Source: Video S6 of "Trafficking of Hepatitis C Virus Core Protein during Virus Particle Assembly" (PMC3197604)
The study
The authors insert a small tetracysteine tag into the core (capsid) protein of hepatitis C virus, so that it can be labelled with a biarsenical dye and filmed in live, virus-producing human hepatoma cells (Huh-7.5). Core was already known to go to the surface of lipid droplets.

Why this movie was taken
It is the washout half of a pair with Video S5, which was filmed with the drug present. Cells infected with the tagged virus, Jc1/core(TC), were labelled with FlAsH at 48 h post-infection and treated with 1 µg/ml Brefeldin A (BFA) for 3 h. BFA disrupts ER-Golgi trafficking by inhibiting ARF1 activation. Here the drug was removed by two washes in Hank's buffered saline before imaging. Green is FlAsH, reporting tagged core; no lipid droplet or other organelle marker is shown. Single panel, spinning disc confocal, 60x objective, 27 frames about 91 s apart. The printed clock runs from 0 to 40 min 37 s. Scale bar 8 µm.

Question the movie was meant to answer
How do the core-labelled structures behave in the period after BFA is removed?

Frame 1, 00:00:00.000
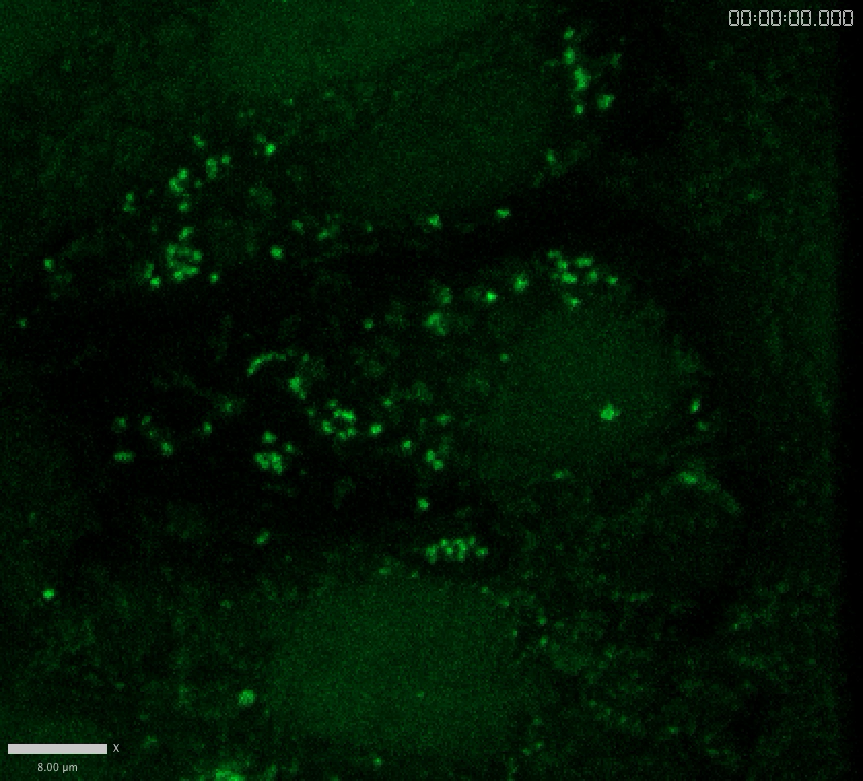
HCV core, the capsid protein, is made at the ER, where it is cleaved free of the viral polyprotein and moves onto lipid droplets. From other work, core is then drawn back to adjoining ER membranes, where RNA is packaged and particles bud before leaving through the secretory pathway. That exit depends on ER-Golgi traffic, which BFA blocks by keeping ARF1 inactive, so COPI coats cannot form and the Golgi collapses into the ER. Because ARF1 and COPI also act on lipid droplets, BFA could affect core at its storage site as well as particle export. With BFA washed out, the test is whether core-bearing structures move, regroup or disperse as traffic is restored.

At the start, after 3 h of drug, these cells still hold core in discrete accumulations, as FlAsH marks roughly micrometre-sized puncta in the cytoplasm around the nuclei. Many are gathered in tight groups, one in a ring and another in a row, and a short curved strand lies among them. Core probably sits on or between clustered droplets here, though without a droplet marker the puncta could also be ER-associated sites. Neighbouring cells differ in core load. The diffuse nuclear haze is probably dye background. One frame cannot show motility.

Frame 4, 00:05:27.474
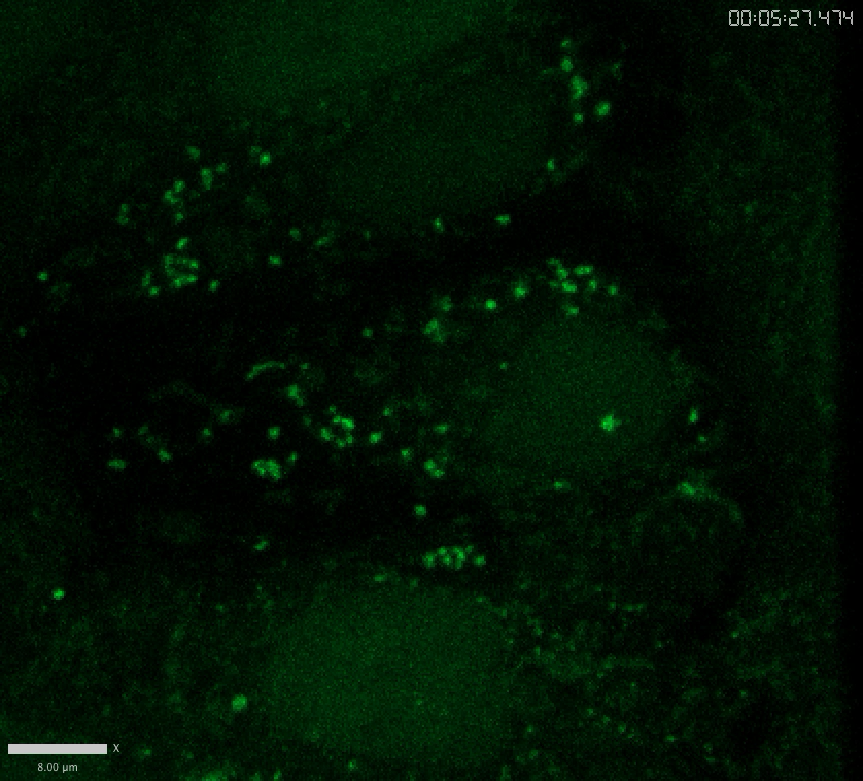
Core stays largely anchored in its original sites during these first five and a half minutes, with no sign that restored traffic is yet clearing it. The ring, the row and the group beside the nucleus keep nearly the same members and spacing, and the curved strand persists. The common shift of the field is stage drift, so only movement relative to neighbours counts as motility.

By that measure, a few core bodies move slowly. One punctum separates by about 1 µm from the compact cluster below the strand, mostly within one 91 s interval, then holds its distance. An isolated punctum in the lower neighbouring cell also shifts by about 1 µm. These steps probably reflect jostling of droplets or ER rather than sustained microtubule runs, though fast trips between frames would be missed.

In other cells, the Golgi typically takes tens of minutes or longer to rebuild after BFA removal, so this stability does not show whether export will recover.

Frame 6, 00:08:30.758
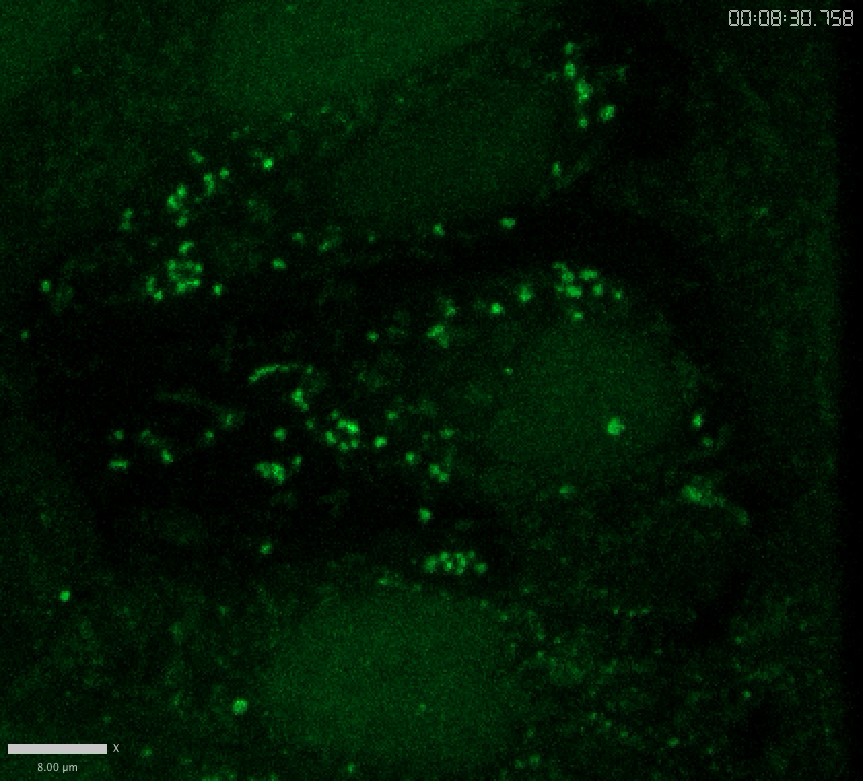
Core remains fixed in its accumulation sites at eight and a half minutes after imaging began. After allowing for the common drift, the ring, the row and the group beside the nucleus keep almost the same members and spacing, and no punctum makes a clear long-range run. Immobility over two more intervals strengthens the view that most core is held on a stable platform, probably clustered droplets bound to ER, rather than in free transport carriers.

The curved strand also holds its form, at about 4 µm long, the same as at the start. It and a fainter strand nearby look longer than at 05:27 only because that frame was dimmer for every structure, including the ring. A weak bridge toward the punctum beyond the strand's far end was already present at 00:00, so core is not seen spreading along it. A shape kept for over eight minutes suggests that the strand, like the puncta, sits on an existing support, perhaps an ER tubule or the edge of a droplet cluster. This stability does not show whether export has resumed.

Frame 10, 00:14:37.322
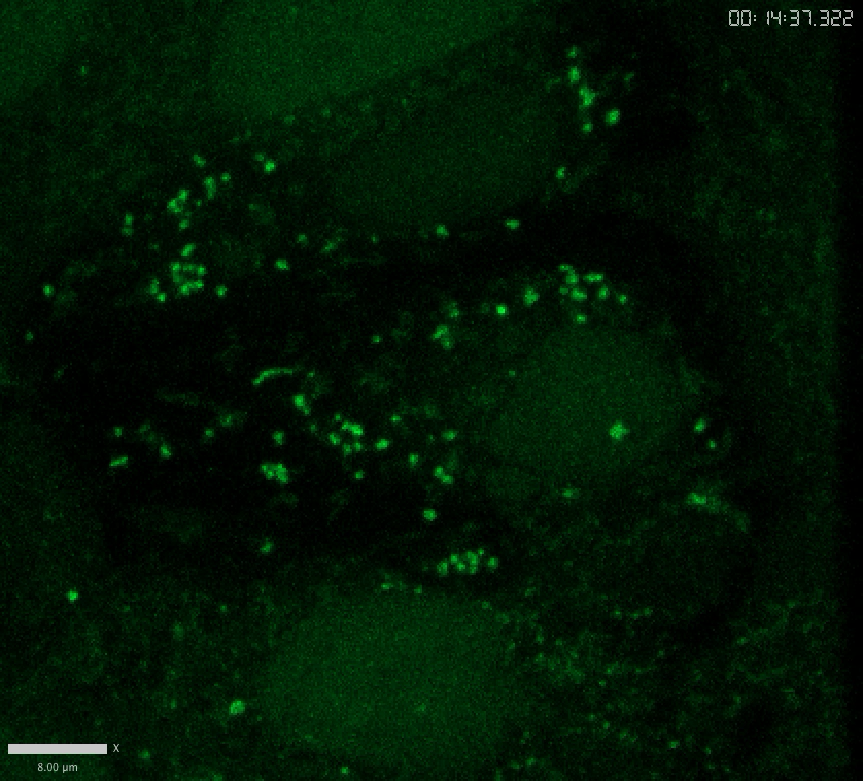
One core body now probably breaks from the general immobility. Until about 11:34, a small punctum sits beside the compact cluster below the strand. By 13:05 it is gone from there and a similar one lies about 3 µm away, toward the nucleus; by 14:37 that one has moved about 1.7 µm further the same way. If they are the same body, this stop-then-go, one-way travel suggests a motor-driven run, probably along microtubules, rather than jostling. Identity is inferred across 91 s gaps, and the cargo could be a small droplet or core-bearing membrane. The direction, inward rather than toward the cell edge, gives no evidence of export.

The row of core bodies shifts roughly 0.8 µm as a unit between 08:30 and 11:34, about equally in both intervals, then stays put, as expected if its members are tethered to shared ER or a droplet cluster. The ring, the perinuclear group and the curved strand hold.

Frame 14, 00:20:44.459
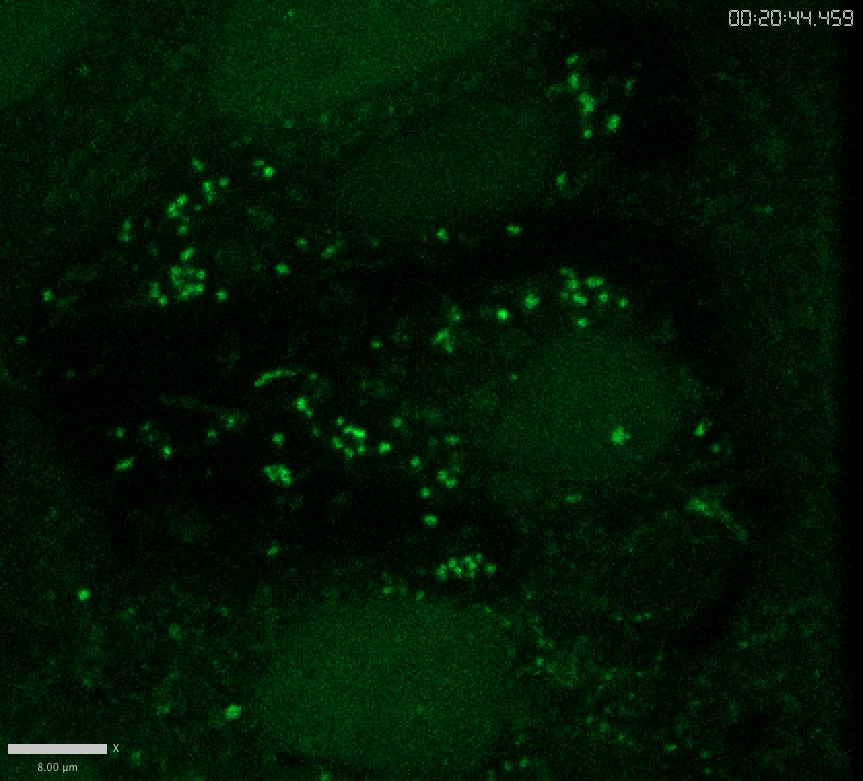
The mobile core body completes its inward run and stops about 6 µm short of the nuclear edge, while nearly all other core stays anchored. Relative to its neighbours it advances about 2.9 µm, then 1.8, then 0.8 µm in successive 91 s intervals, and holds still from 19:13 to 20:44. It stops between a pair of core bodies and a lone one without merging with either. One isolated punctum sits in its path at every time point, which strengthens the case that this is the same body seen leaving the compact cluster, now roughly 10 µm away.

Such persistent direction argues for active transport. The whole run averages about 0.02 µm/s, with 0.03 to 0.04 µm/s in its fastest intervals, slower than the 0.13 µm/s reported for moving core puncta imaged every 2 s (PMC3252379) but near the 0.04 µm/s mean of droplets coated with core's lipid-binding domain (PMC3815211). The cargo probably moves in short runs with pauses, or is towed by a slowly sliding ER tubule. The ring, row and curved strand hold, so restored mobility is not general, and without a BFA comparison this run cannot be credited to washout.

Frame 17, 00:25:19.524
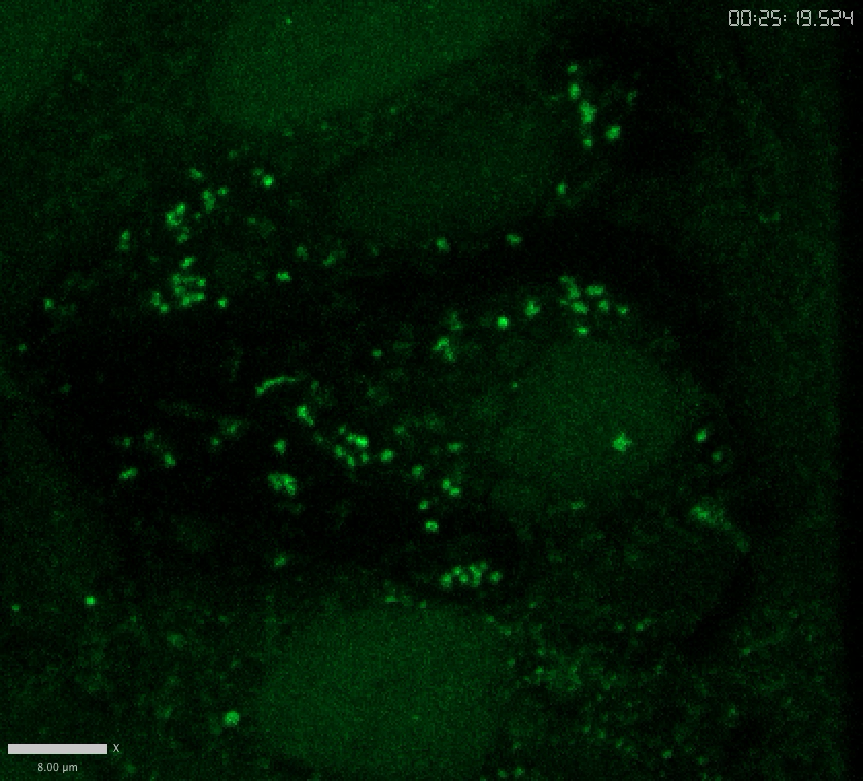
Most core remains anchored at its storage sites, now 25 minutes into imaging, so any recovery of traffic still leaves this pool visibly intact. The ring, the row, the perinuclear group and the curved strand keep nearly the same members and form.

The body that travelled inward makes no further run. It keeps its place between the pair and the lone body until 23:48, then slips about 0.5 µm away from the pair, while the lone body moves slightly toward it. It has probably paused on a loose tether to ER or a neighbouring droplet, and this small backward step fits jostling better than motor-driven transport.

The bright isolated punctum in the lower cell behaves differently. It shifts by a further half micrometre, mostly between 22:16 and 23:48, on the same inward course it has kept since the start, about 3.4 µm in all. Such slow, persistent creep is more likely carriage by flowing cytoplasm or sliding ER than random jostling. Without a marker for the Golgi or secreted particles, stable core neither shows nor rules out restored export.

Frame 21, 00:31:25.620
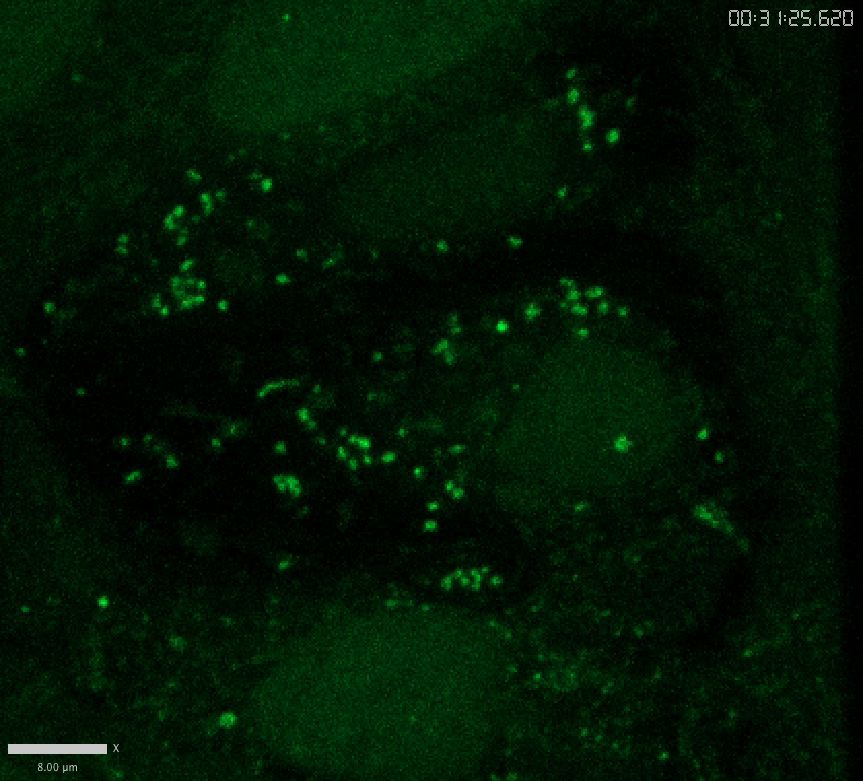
Core is still held in its established accumulations at 31 minutes, and the motion that remains is local and slow. The ring, the row, the perinuclear group and the curved strand keep their form, so this pool neither disperses nor visibly regroups.

The body that travelled inward earlier swings out and back. It slips another 0.5 µm away from the pair by 26:51, then returns by about 0.5 and 0.6 µm in the next two intervals, and stays from 29:54, again about 2 µm from the pair. The lone body has moved slightly closer to it. This back-and-forth, with no net advance, supports a loose tether to ER or a neighbouring droplet, not a resumed motor-driven run.

In the lower cell, the bright isolated punctum creeps about 1 µm toward the nucleus over six minutes, and a fainter one ahead of it, on the nuclear side, shifts by about the same amount. Moving together at about 0.003 µm/s, they are probably carried by sliding ER or cytoplasm. Another punctum nearer the nucleus drifts slightly the other way, so the movement is not shared across the cell. None of this reports on export.

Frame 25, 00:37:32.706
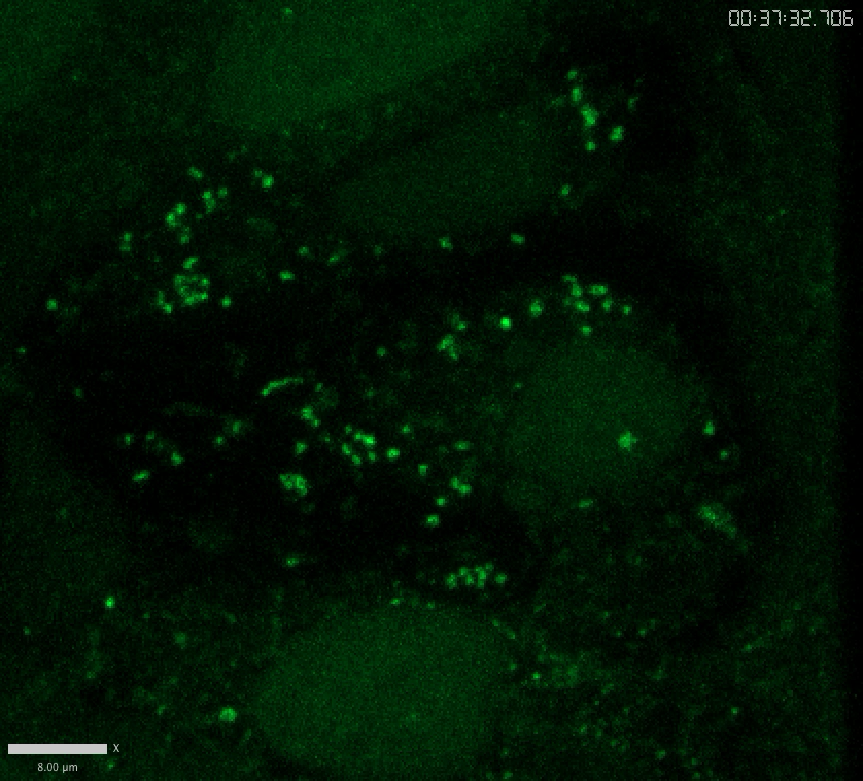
Most core remains on its established platform at 37.5 minutes, and again only single bodies move. The ring, the row, the perinuclear group and the curved strand keep their form, so neither dispersal nor progressive clustering follows washout within this period.

One core body just above the compact cluster below the strand does move. It stays put until 32:58, advances nearly 0.9 µm toward the nuclear side by 34:29, then slows and stops by 36:01, having covered about 1.3 µm. The cluster beside it shifts only slightly, so local drift does not explain the step. A brief motor-driven run or a tug from sliding ER could; one decelerating step cannot separate them.

The earlier traveller creeps about 0.4 µm, but the pair drifts the same way, so the gap between them closes by less than 0.2 µm. It therefore now moves mostly with its neighbours, as expected if they share a slowly sliding support. Such sparse, short movements show that some core-bearing structures are mobile, but not that secretion has resumed.

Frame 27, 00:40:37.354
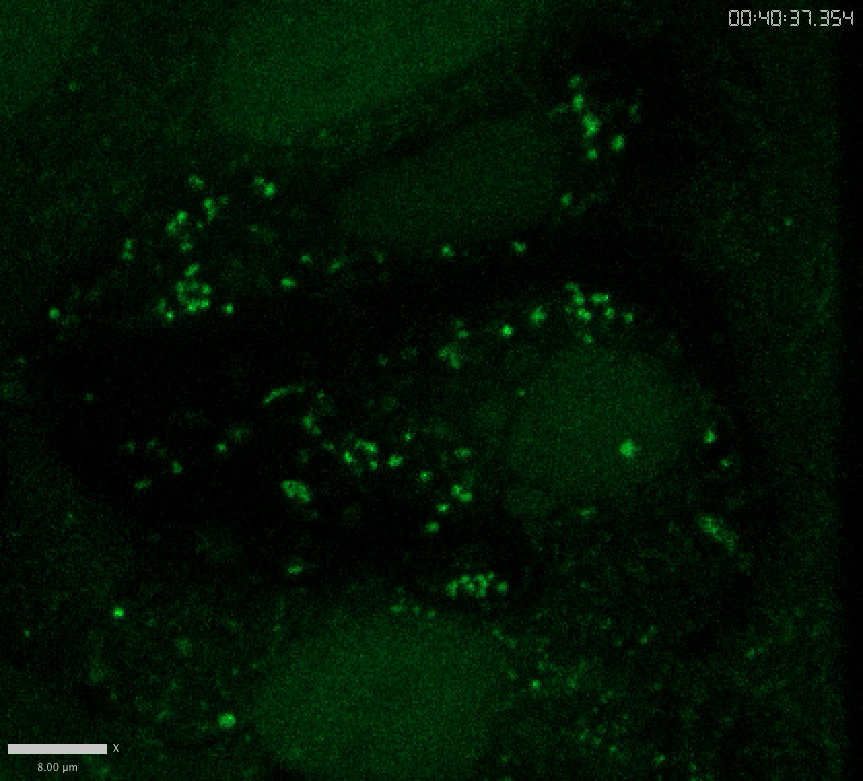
Most core remains in its storage sites at the end of the 40 min recording. The ring, the row and the perinuclear group keep their arrangement, and the earlier traveller holds its place between the pair and the lone body. BFA removal is thus followed by neither wholesale dispersal nor steady coalescence of core, as expected if most of it is bound to a stable platform.

Small movements continue. A faint body at the outer end of the strand-bearing cell shifts inward by about 0.8 µm, mostly by 39:05, which regains the ground it had lost outward since 34:29, so this is wandering rather than directed travel. The bright isolated punctum in the lower cell then resumes its creep toward the nucleus by about 0.6 µm, as sliding ER or cytoplasm could carry it.

The body just above the compact cluster nearly fades by 40:37, but the strand and several nearby puncta also dim, so a focus change is likelier than core release. The one long run shows that transport can occur, but whether washout enabled it or restored export remains unresolved.

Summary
HCV core, made at the ER, moves onto lipid droplets, then returns to adjoining ER for particle assembly. Export follows through the secretory pathway, which BFA blocks by inhibiting ARF1.

After washout, most core stayed in discrete accumulations from 00:00 to 40:37. The ring, row and perinuclear group kept their arrangement, as expected if core is bound to clustered droplets or ER. The row slid roughly 0.8 µm as a unit after 08:30. The curved strand stayed about 4 µm long throughout.

A few core bodies moved. One left the compact cluster below the strand after 11:34, travelled about 10 µm toward the nucleus by 19:13, stopped about 6 µm short of it, then lingered between a pair and a lone body. This averages about 0.02 µm/s, probably motor-driven runs with pauses or towing by ER. Another advanced about 1.3 µm after 32:58. In the lower cell, an isolated punctum crept inward by about 5 µm over the whole recording. No marker here reports Golgi recovery or secretion.

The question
The movie answers partly. In the 40 min after imaging began, core-labelled structures were mostly stationary relative to their neighbours, with rare single bodies moving. The frames at 00:00, 08:30, 20:44, 31:25 and 40:37 show the stable groups. Those from 11:34 to 19:13 show the one long, directed run, and those from 32:58 to 34:29 a short step. There was no general dispersal, coalescence or progressive return of motility.

With BFA present (Video S5), steps over 0.5 µm relative to neighbours are about as rare, roughly 2 to 4% per 90 s against 3% here. No comparable long run was found there, and slow drift of core bodies over 28 min is smaller. With one field each and no untreated control matched in sampling, a single run cannot be credited to washout. Sampling every 91 s would miss fast trips, and export was not measured.

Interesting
1. Two isolated puncta in the lower cell converge steadily, from about 18 to 12 µm apart between 00:00 and 40:37, the outer one moving more. Slow cytoplasmic flow, cell reshaping or sliding ER could carry them. The convergence is clear, the cause uncertain. Imaging ER and microtubules together, with and without nocodazole, would test this.

2. A bright core body stays within the central cell's nuclear outline throughout. It could be intranuclear, in an envelope invagination, or on a droplet above or below the nucleus. Its persistence is certain, its depth is not. Z-stacks with lamin and lipid droplet markers would decide.

3. Core forms a curved strand about 4 µm long that persists for about 40 min. It may line an ER tubule or a droplet cluster's edge, giving core a platform unlike the puncta. The shape is clear, the identity a guess. ER and droplet markers, or correlative electron microscopy, would identify it; photobleaching would show whether its core exchanges.

